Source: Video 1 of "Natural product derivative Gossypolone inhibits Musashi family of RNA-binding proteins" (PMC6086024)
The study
The authors test gossypolone (Gn), a metabolite of the natural product gossypol, as a candidate small molecule acting on the Musashi RNA-binding proteins, using binding assays, human colon cancer cell lines and tumour xenografts in mice.

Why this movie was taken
It is one of a pair of live recordings of DLD-1 human colon cancer cells, one with 20 µM Gn and one with the solvent DMSO as control. The caption does not say which is which; from the order in the text and the frames, this is taken to be the Gn recording. It is a single grey-scale, transmitted-light view (it looks like phase contrast) from an EVOS FL Auto system, cropped in ImageJ. There is no fluorescent marker. The yellow clock runs from 00:00:00 to 72:00:00, read as hours; 217 frames, so about 20 min apart if evenly spaced. Scale bar 20 µm (printed as "20 uM").

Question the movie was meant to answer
How do the appearance, behaviour and number of the cells in view change, if at all, over three days in the compound, and when?

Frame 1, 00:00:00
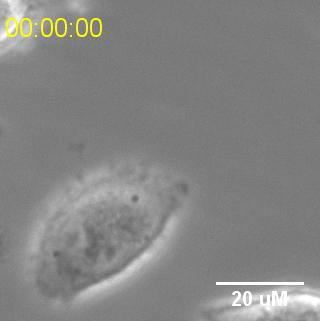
This DLD-1 colon cancer cell is alive, attached and interphase-like at the start. It lies spread over about 45 by 20 µm, with a thin, ruffled-looking margin along one long side and a smooth, taut-looking edge along the other, where the bright phase halo suggests a steeper, thicker border. The broad central oval is probably the nucleus, and the dark patches in it may be nucleoli; the small dense granule could be a vesicle or lipid droplet. There is no rounding, blebbing or shrinkage. Parts of two neighbours enter at the margins, with bare substrate between, so this cell has room to migrate and divide.

DLD-1 cells grow as adherent epithelial cells and, from other work, double in roughly a day, so an unhindered cell could divide two or three times in 72 hours. Musashi proteins bind target mRNAs such as NUMB and APC and limit their translation, which supports Notch and Wnt signalling. Gossypolone is being tested as a blocker of that binding, but gossypol relatives can also inhibit Bcl-2-family survival proteins, so a death response alone would not identify the target. This view reports morphology, division and death, not Musashi activity.

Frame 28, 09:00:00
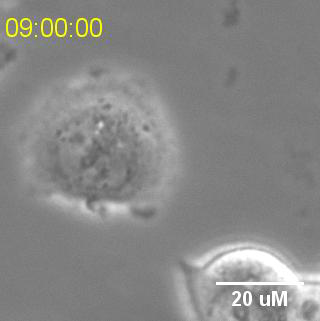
The cell stays in interphase and spreads while crawling slowly toward its ruffled margin. Its elongated body becomes a broad, low disc about 35 µm across, with the thin skirt widest at the front. Actin polymerisation and new adhesions probably extend that front while myosin-driven contraction draws in the smooth, thick rear edge. Early drift of the whole field exaggerates the travel: relative to debris on the substrate, the cell advances only about 7 µm between 03:00 and 09:00.

The dark patches keep their arrangement for most of the interval, supporting nucleoli in an intact nucleus. Dark granules and a few bright points gather on its leading side, mainly from 04:40; these may be endosomes, lysosomes or lipid droplets. They could reflect early compound stress or ordinary trafficking, which this view cannot separate.

The neighbour looks more domed, suggesting that it has thickened or contracted, but its corner remains spread. Neither cell visibly divides or dies.

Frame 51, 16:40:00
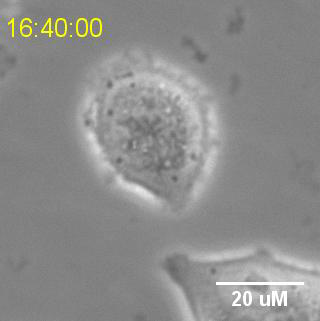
The neighbour divides early in this interval. At 09:20 it pulls up into a smooth, bright sphere about 18 µm across, and by 10:00 it has cleaved into two lobes, the outer one edged with small blebs. That fits mitotic rounding followed by cytokinesis, when elsewhere actomyosin is cleared from the poles as the equator contracts (PMC8490981). The cleft persists until about 11:20 as the lobes flatten, and the surface is flat again by 11:40. Chromosomes cannot be seen, but the smooth sphere and quick re-adhesion argue against death. At least this cell can therefore still enter and leave mitosis about ten hours in.

The central cell creeps about 4 µm further by 12:40, then changes its direction of migration. The flank facing away from the neighbour withdraws roughly 12 µm by 16:40 while the opposite side advances about half as far, leaving a compact teardrop with a narrower skirt. Probably actomyosin contraction and adhesion release now outpace protrusion. Its dark granules spread around the cell body, and the central region becomes grainier, making the nucleoli harder to follow. That could reflect thickening or vesicle redistribution, with no clear sign of compound toxicity. This cell does not visibly divide.

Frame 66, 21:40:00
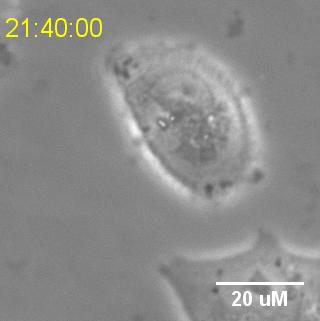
The central cell settles into directed migration, continuing away from the flank it withdrew earlier. It travels about 8 µm in five hours, and its pointed tail broadens as it elongates across the direction of travel. It now has a smooth, thick rear edge and a broad skirt in front, the polarity it had at the start. Front protrusion and rear contraction are probably coordinated again.

Dark granules collect at both ends of the rear edge. Some may be organelles swept there by flow; others may be debris, because the leading margin reaches a fleck by 17:20 that is later gone from the substrate. The cell centre becomes less grainy, consistent with flattening, while a few refractile vesicles or droplets grow more distinct over it. They could be early stress or ordinary storage.

The neighbour stays spread, gains visible granules and extends a short point toward this cell. Neither divides or dies; the central cell's lack of division by 21:40 does not yet show arrest.

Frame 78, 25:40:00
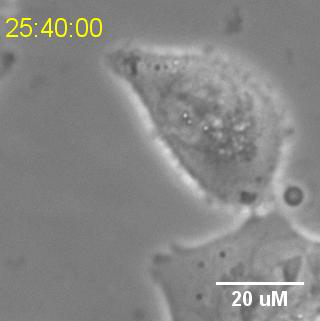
The central cell and its neighbour make contact, probably starting an epithelial junction. The neighbour's point reaches across the gap while the central cell advances, and they touch between 23:40 and 24:20. The contact persists to 25:40 as a narrow bridge, so it is more than a brief brush. DLD-1 cells form E-cadherin junctions in other work, but phase contrast cannot show whether one has assembled here.

The central cell's leading side advances about 7 µm, while its granule-rich far corner hardly moves. The cell stretches into a triangle with taut edges, probably because adhesions anchor that corner while cortical tension straightens the margins between attachments. Refractile vesicles or droplets become more numerous in the central granular region, compatible with mild stress or ordinary trafficking.

Round bodies up to about 5 µm across appear beside the contact from 24:20 and shift between frames. They are probably loose debris or cell fragments; no cell here visibly sheds them. Neither cell divides, rounds up or dies.

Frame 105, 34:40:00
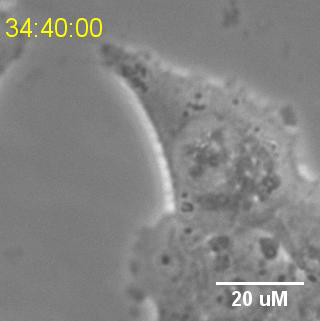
The central cell and its neighbour turn their narrow bridge into a broad epithelial-style contact, widening from about 7 µm to roughly 30 µm. Most of the change comes after 28:40: the bright halo between them fades by 30:00, and by 31:40 their surfaces are nearly continuous. Adhesion probably spreads along the shared border, with cadherin junctions likely but not shown.

The granule-rich far corner stays anchored, so the cell's free edge bows inward between that corner and the contact, as expected of a contractile actin cable under tension. The cell also flattens: a rounded nucleus with a dark, irregular nucleolus becomes clear by 31:40, with the granular region beside it, probably perinuclear organelles. Bright droplets become fewer, while dark granules and some larger vesicles accumulate in both cells, compatible with lysosomal or lipid storage or mild stress.

The neighbour pushes several micrometres over bare substrate. The central cell has not visibly divided in nearly 35 hours, suggesting slow cycling, but one cell cannot establish drug-induced arrest. No cell visibly dies.

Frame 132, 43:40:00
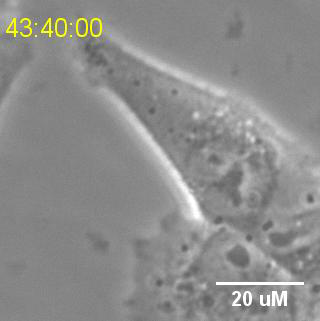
The central cell stretches into a long wedge, held in the epithelial sheet at one end and extending over bare substrate at the other. Its granule-rich corner, previously anchored, becomes protrusive: after drift is allowed for, it advances about 6 µm toward another cell, mostly after 39:20, and puts out a small foot by 42:00. The bowed free edge straightens as its contact end moves inward, probably because actomyosin tension is pulling between shifting adhesions. The neighbouring sheet fills the remaining bright notch beside this cell, so their contact lengthens.

The nucleus stays intact, with a large irregular nucleolus and a smaller round one. Bright droplets increase again, gathering beside the nucleus away from the sheet, and a ring-like vacuole appears over it at 42:00, compatible with storage or mild stress.

A second neighbour nucleus with a large nucleolus comes into view beside the one already visible, and a border becomes clear between them. They could be daughters of the earlier division, but the sheet already held other cells, so their lineage is unproven. No cell visibly divides or dies; the central cell's 43 hours without division strengthens the case for slow cycling or arrest.

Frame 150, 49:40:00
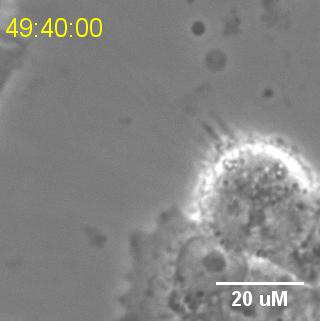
The central cell abruptly loses its long attachment and recoils into a thick dome against the epithelial sheet. Its far tip first gives ground slowly: from about 48:00 granules there shift inward and the tip thins, receding nearly 10 µm by 49:20 while the cell keeps its wedge shape. Within the next 20 minutes the rest of the arm, roughly 30 µm, snaps back. Adhesions at that end probably weakened gradually, then failed together under actomyosin tension. The thin dark strands pointing back along the lost arm look like retraction fibres, the bright halo fits a steeper cell, and the roughened rim suggests ruffles or small blebs.

Simple recoil and the start of death both remain possible. Mitotic entry is less likely: the branched nucleolus is sharp at 49:20 and can still be traced, blurred, at 49:40, so the nucleus has not clearly broken down or condensed, and the rim is rougher than the smooth sphere the neighbour formed when it divided.

The neighbour remains spread, with an intact nucleus and large nucleolus, so this is not a field-wide collapse. No division or cell lysis is visible.

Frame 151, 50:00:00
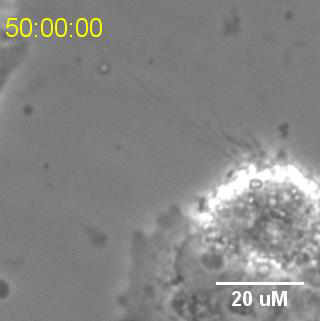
The central cell keeps contracting after its recoil, and its surface becomes rougher. In 20 minutes its free edge draws in another 5 µm or so toward the sheet, and its bright rim thickens and breaks into uneven lobes. That fits a steeper cell with blebs, probably as actomyosin pressure pushes membrane away from a weakened cortex. Retraction fibres now trace back along much of the lost arm, showing that thin membrane tethers stayed attached when the main adhesions failed.

The cytoplasm turns coarsely granular with scattered refractile vesicles, and the nucleoli can no longer be followed. Cell thickening could hide them, as could nuclear breakdown in mitosis or death. Bright, irregular patches along the border with the neighbour suggest that this contact is also loosening or being overlain by blebs.

The lumpy contraction now leans toward early death over smooth mitotic rounding, but neither lysis nor nuclear fragmentation is visible. The neighbour remains spread with its large nucleolus, though that is less sharp.

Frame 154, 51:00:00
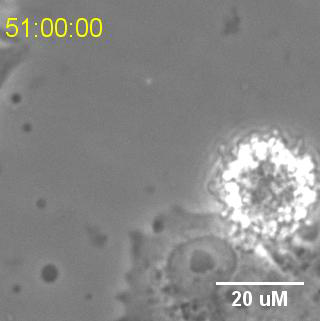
The central cell appears to have entered the execution phase of cell death, most likely apoptosis. Within 20 minutes it pulls in its remaining spread margin and becomes a ball roughly 22–25 µm across, studded with bright knobs about 1–2 µm wide. The knobs change pattern from frame to frame, so the cell is actively blebbing. In apoptosis elsewhere, caspase-cleaved ROCK1 drives such actomyosin contraction; caspase activity is not shown here. Mitotic rounding is now unlikely, since it usually gives a smooth sphere, although the nucleus is hidden and no fragmentation can be seen.

By 51:00 paler, thin-walled blebs swell from the free side, and the retraction fibres have faded. The cell also shifts a few micrometres away from the sheet, so its broad contact is largely lost, and a border between neighbouring cells emerges beside it. The adjacent neighbour stays spread, with an intact oval nucleus and large nucleolus, so this death is still confined to one cell. It fits compound toxicity, but neither lysis nor the molecular target is visible.

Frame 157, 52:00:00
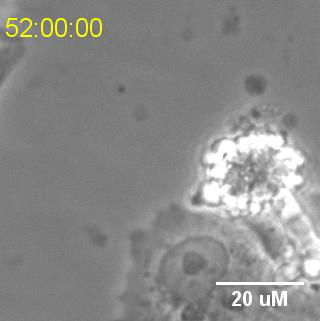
The dying central cell keeps blebbing without lysing, and it probably throws out very large protrusions. It remains a refractile ball, though by 52:00 it is less round, about 23 by 18 µm, and many of its fine knobs have given way to lobes 2–4 µm wide. Blebs are probably enlarging or merging as contractile cycling slows. A granular fringe on its free side may be membrane fragments, and a pointed corner beside the sheet suggests residual adhesion. The nucleus stays hidden, so apoptosis remains likely but unproven.

A second, smooth, refractile body about 12 by 17 µm appears against it at 51:20, tapering to a neck at the ball. The ball itself is then only about 20 by 18 µm, down from 22–25 µm twenty minutes before, as if cytoplasm had been squeezed into the new body. By 51:40 a similar body lies along another flank, stretched to over 20 µm, and by 52:00 only a bright strand with a swollen tip leads away over the sheet. A giant bleb or extended protrusion of the dying cell is therefore the better reading, although a loosely attached cell passing by cannot be excluded at 20-minute intervals. The sudden changes argue against division of the dying cell.

The neighbour stays spread, with its nucleus and nucleolus intact.

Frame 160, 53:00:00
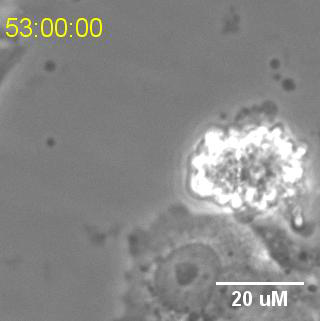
The dying cell keeps blebbing vigorously an hour on, so its cortex is still contractile and it probably still has ATP; passive lysis would not produce blebs that come and go. At 52:20 a two-lobed, refractile protrusion about 10 µm long reaches over the sheet. By 52:40 it is gone, and the cell shows a smooth bleb-like sphere about 5 µm wide at the sheet-side corner and a paler, thin-walled bleb over the neighbour. Neither remains at 53:00. Some blebs probably retract, while others may detach as apoptotic bodies.

The 52:20 protrusion is continuous with the cell, which supports reading the earlier large bodies beside it as protrusions or fragments of the same cell. The cell body also broadens again, to about 24 by 20 µm at 52:20 and 26 by 19 µm by 53:00, as expected if much of the extruded cytoplasm returned. Its nucleus remains hidden. Small drifting bodies could be shed fragments or loose debris.

The neighbour stays spread, with a clear nuclear outline and large nucleolus, so death is not visibly spreading.

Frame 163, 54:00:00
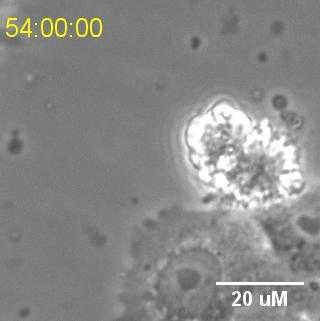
The dying cell begins to divide its contents between two unequal, still-blebbing lobes, possibly the start of breakup into large fragments. One end already has a smoother rim at 53:20 while the other carries fine knobs. By 54:00 a notch cuts into the free side, and the cell spans roughly 32 µm along its long axis. The free-side lobe bears broad, thin-walled blebs, where membrane has probably lifted over a wider stretch of weakened cortex; the sheet-side lobe keeps its small knobs, so contractility may differ between them.

The lobes remain joined, so separation is not shown. A second dying cell pressed against the first, perhaps the body seen near 51:20, would look similar. Abnormal cytokinesis is less likely after three hours of coarse blebbing, but the hidden chromatin leaves it open.

Small bodies nearby could be shed fragments or debris. The adjacent neighbours stay spread, with distinct nucleoli, so neither shares this collapse.

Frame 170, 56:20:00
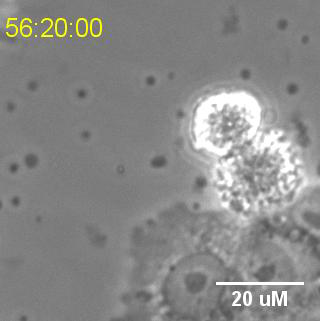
The dying cell mass resolves into two unlike bodies, but probably not by steady division. The notch nearly disappears at 54:40, when both lobes share a knobbly, oval outline, then deepens from 55:40. By 56:20 the outer body is a smooth, bright ball about 15 µm wide, touching a granular one about 20 µm wide. The smooth body has largely stopped blebbing, so its cortex has probably reattached to the membrane or lost contractility. The other keeps fine knobs but a dimmer rim, perhaps because it is flatter or losing material.

Together they roughly match the volume of the earlier 22–25 µm ball, which fits large-scale fragmentation or late, abnormal cytokinesis; two adjoining cells also remain possible. Complete separation and lysis are not evident.

Loose bodies become more numerous, possibly fragments from cells here or elsewhere. The sheet stays attached: the neighbour's nucleus remains intact, and another nucleus with a distinct nucleolus appears beside it, probably as a cell shifts or flattens into the space.

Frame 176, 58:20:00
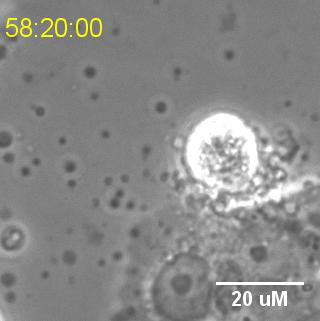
The granular half of the dying mass breaks down, while the smooth half survives as a compact, refractile ball. From 56:40 the granular body dims and flattens against the sheet, and between 58:00 and 58:20 it disappears as a coherent body, leaving scattered vesicles about 1–3 µm wide. Loose bodies over the bare substrate roughly double in the same 20 minutes, so many were probably shed from it. It probably lost cortical tension and fell into apoptotic bodies, perhaps with membrane rupture (secondary necrosis), which phase contrast cannot confirm. The ball, about 16 µm wide, drops some 6 µm into the vacated space. It hardly enlarges, which argues against it absorbing its partner. The differing fates favour fragmentation or two cells over a successful division.

A straight, bright edge appears along the sheet at 57:20, fitting a thickened or contracting border beside the dying cell, then becomes lumpy with vesicles.

The neighbours stay attached with distinct nucleoli, but the front one shows a first sign of stress: by 58:20 pale, round compartments line one side of its intact nuclear outline. They could be swollen ER, endolysosomes or macropinosomes.

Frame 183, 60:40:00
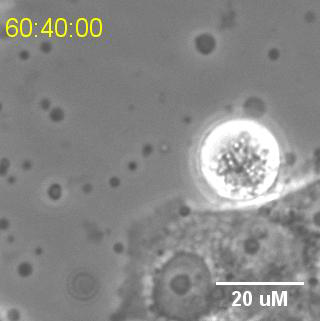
The surviving ball settles into a smooth, non-blebbing state while the remains of its partner clear away. It enlarges from about 16 to 18 µm, mostly by 58:40, perhaps through water uptake as volume control fails, though flattening or a focus shift could contribute. Its bright rim suggests it has not yet lysed. The coarse granules inside rearrange between frames and separate from a clearer periphery, probably as organelles and vacuoles cluster; no nucleus or chromosome plate is visible. A fragment this large and smooth makes a second rounded cell, or an abnormal daughter, more plausible than before.

The vesicles beside it thin out and are mostly gone by 60:00, probably dispersed into the medium; some could have been engulfed, but no uptake is visible. The sheet's border becomes clean and taut as the debris leaves, consistent with contractile actin along its free edge. The ball moves about 5 µm along this border, so it is at most weakly anchored.

The front neighbour becomes visibly vacuolated while still spread. Pale compartments 1–2 µm wide now ring much of its nucleus and stipple the cytoplasm beyond. Its nucleolus, angular until the last few hours, is rounder and gains a paler spot by about 60:00. Both suggest growing stress, though the compartments' identity is not shown. No neighbour divides or dies.

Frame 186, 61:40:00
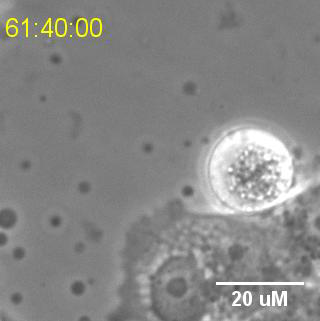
The rounded survivor keeps its membrane barrier but seems to be slowly losing density, so it has neither recovered nor lysed. It widens from about 17.5 to 18.5 µm, and by 61:40 its rim is less brilliant, with a broader, clearer periphery and a thin, crisp outline on the free side. Slow water uptake would fit, though slight flattening or a focus change could do the same. Its granules reshuffle between frames and end as a finer, more compact cluster nearer the sheet, probably vesicles and organelles in a cytoplasm still fluid enough to let them move. No nucleus, blebbing or respreading is visible.

The ball shifts about 3 µm along and against the sheet, whose border now curves around it, suggesting weak adhesion or a yielding edge. Beneath that border, one neighbour's nucleolus moves 3–4 µm toward the adjoining nucleus, so the sheet is still rearranging.

The front neighbour's vacuoles multiply, spreading from the nuclear rim until its cytoplasm looks foamy, although its skirt stays spread. Both nucleoli stay distinct, and no neighbour divides or dies.

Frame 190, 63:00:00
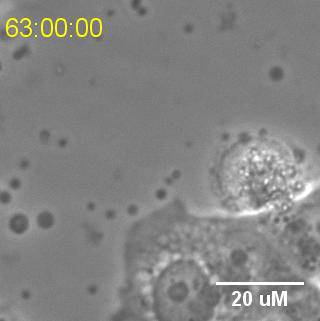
The surviving ball finally loses its membrane barrier, ending as a lysed remnant about 12 hours after vigorous blebbing began. It stays smooth-edged at about 19 µm until 62:40, dimming only slightly, while its granules reshuffle and lie closer to the sheet. By 63:00 its brightness has collapsed and its rim is ragged, yet it remains almost as wide. Soluble protein has probably leaked out, bringing its refractive index closer to the medium's, while organelles and vesicles remain in a loose meshwork. Some vesicles 1–2 µm wide now spill over the border of the sheet.

This fits secondary necrosis after apoptosis. Elsewhere, NINJ1 drives such terminal membrane rupture (PMC12401683); neither that protein nor dye entry is tested here. The earlier swelling and slow dimming were slight, so gradual permeabilisation may have preceded rupture. No nucleus becomes recognisable in the remnant.

The neighbours stay spread with distinct nucleoli, and one nucleus keeps a crisp oval outline, so lysis has not visibly spread. That same front neighbour is not healthy, however: pale vacuoles crowd its cytoplasm and ring its nucleus.

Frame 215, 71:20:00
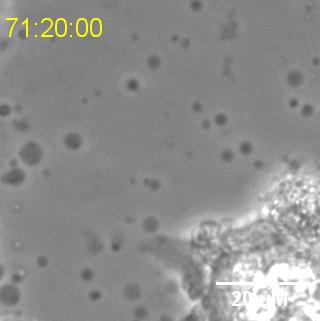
The sheet now collapses, so severe injury is no longer confined to the first cell. The front neighbour keeps its skirt and nucleolus through 70:40, but its pale compartments have enlarged to roughly 2–3 µm. They could be swollen ER, endolysosomes or macropinosomes; dilated ER and mitochondria produce such vacuolation in paraptosis elsewhere (PMC11546839). Having been present for hours, they mark stress well before detachment.

Between 70:40 and 71:00 this cell withdraws most of its spread margin by over 10 µm, leaving a thin tail and a rough edge. By 71:20 intensely refractile lobes replace the flat region where the nuclei lay, and no nucleolus remains recognisable. Adhesion failure with contraction and blebbing probably repeats the first cell's collapse, and is as abrupt, favouring early death over mitotic rounding, though neither lysis nor nuclear fragmentation is visible.

The lysed remnant had narrowed to about 16 µm and settled over the border, without clear engulfment; it then shifts some 15 µm as the sheet retracts. This delayed second collapse fits cumulative compound toxicity, but not a specific target.

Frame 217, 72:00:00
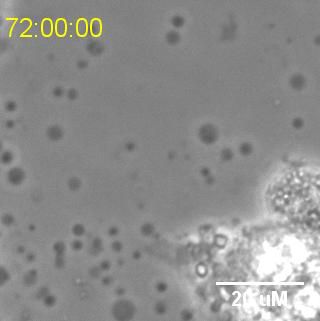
The front neighbour keeps collapsing to the end of the recording, without lysing. Its margin changes shape within 20 minutes: a vesicle-packed lobe about 6 µm wide bulges from the free side at 71:40 and is gone by 72:00, when ring-like vesicles 2–3 µm wide lie nearby. The lobe probably retracted or broke up, consistent with continuing blebbing. The thin tail fades but remains. The thick, intensely refractile mass persists, so much of the sheet's protein is probably still retained, though it may include more than one cell. No nucleus is recognisable, so apoptosis remains likely but unproven.

The lysed remnant stays a granular ghost and draws slightly away from the neighbour, again without visible engulfment.

Over three days, this small view shows one early division by a neighbour, no division of the central cell, its death between about 48 and 63 hours, then collapse of its vacuolated neighbours near 71 hours. In the paired recording, cells divide repeatedly and fill the view by 72 hours, as DMSO cells should. The contrast supports taking this as the Gn recording and fits slow, cumulative toxicity, but it is one small field each, and Musashi involvement needs molecular evidence.

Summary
DLD-1 cells live by adhering, migrating, dividing and joining an epithelial sheet; here adhesion and migration outlast proliferation, then fail. The central cell starts spread and interphase-like, crawls and repolarises, touches its neighbour near 24 h and broadens that contact by 34:40. A neighbour divides early, rounding at 09:20, cleaving by 10:00 and re-flattening by 11:40; the central cell never visibly does. From about 48:00 its far tip gives ground slowly, then the whole arm snaps back between 49:20 and 49:40, probably as adhesions fail under actomyosin tension. By 50:20 it is a coarsely blebbing ball, most likely apoptotic. The mass resolves into two bodies by 56:20. The granular one disintegrates by 58:20; the smooth one stays refractile until 62:40, then loses its barrier by 63:00, fitting secondary necrosis. The front neighbour stays spread meanwhile but gains pale vacuoles from about 58 h, and collapses abruptly between 70:40 and 71:00. It remains contracted and refractile at 72:00. Onset therefore takes days, while each detachment takes well under an hour.

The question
The movie answers largely for appearance and behaviour: the cell is spread at 00:00:00 and in a sheet at 34:40, blebs at 52:00, is reduced to a ball and debris at 58:20, and at 72:00 leaves only a ghost beside a collapsing neighbour. Visible failure begins around 48 h and reaches the neighbours near 71 h, after about 13 h of vacuolation. Number is answered less well: one early division, one clear cell loss, and cells cut off by the frame. The paired recording differs sharply: cells round up and divide repeatedly, several at once near 50 h, and almost fill the view by 72 h. That supports reading this movie as Gn and the pair as DMSO, although the caption does not say so. One field each cannot give rates, and nothing here reports Musashi activity.

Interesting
1. Pale vacuoles fill the front neighbour for about 13 h before it collapses, whereas the central cell shows no such foam before its recoil. They could be swollen ER, endolysosomes or macropinosomes; swollen ER and mitochondria mark paraptosis elsewhere (PMC11546839). The sequence is fairly certain, the identity is not. ER and LAMP1 reporters, dextran uptake and caspase inhibition would separate these.

2. The dying mass yields two bodies that lose integrity about five hours apart. This could be fragmentation, failed cytokinesis or a second cell; I am unsure which. Imaging H2B and a membrane label with a caspase-3 reporter and propidium iodide would show which body holds chromatin and when each ruptures. NINJ1 knockout would test active rupture.

3. The front neighbour's nucleolus is angular at 40–50 h but rounder by 58–60 h, with a pale spot from about 60 h, as vacuoles appear. Cells in the paired recording still have irregular nucleoli at 72 h. Blocking RNA polymerase I makes nucleoli compact and spherical elsewhere (PMC9385865), so reduced rRNA transcription is one possibility; a change in nuclear height is another. This is one nucleus, so my confidence is low. Fibrillarin and UBF imaging with 5-ethynyluridine labelling, against DMSO, would test it.

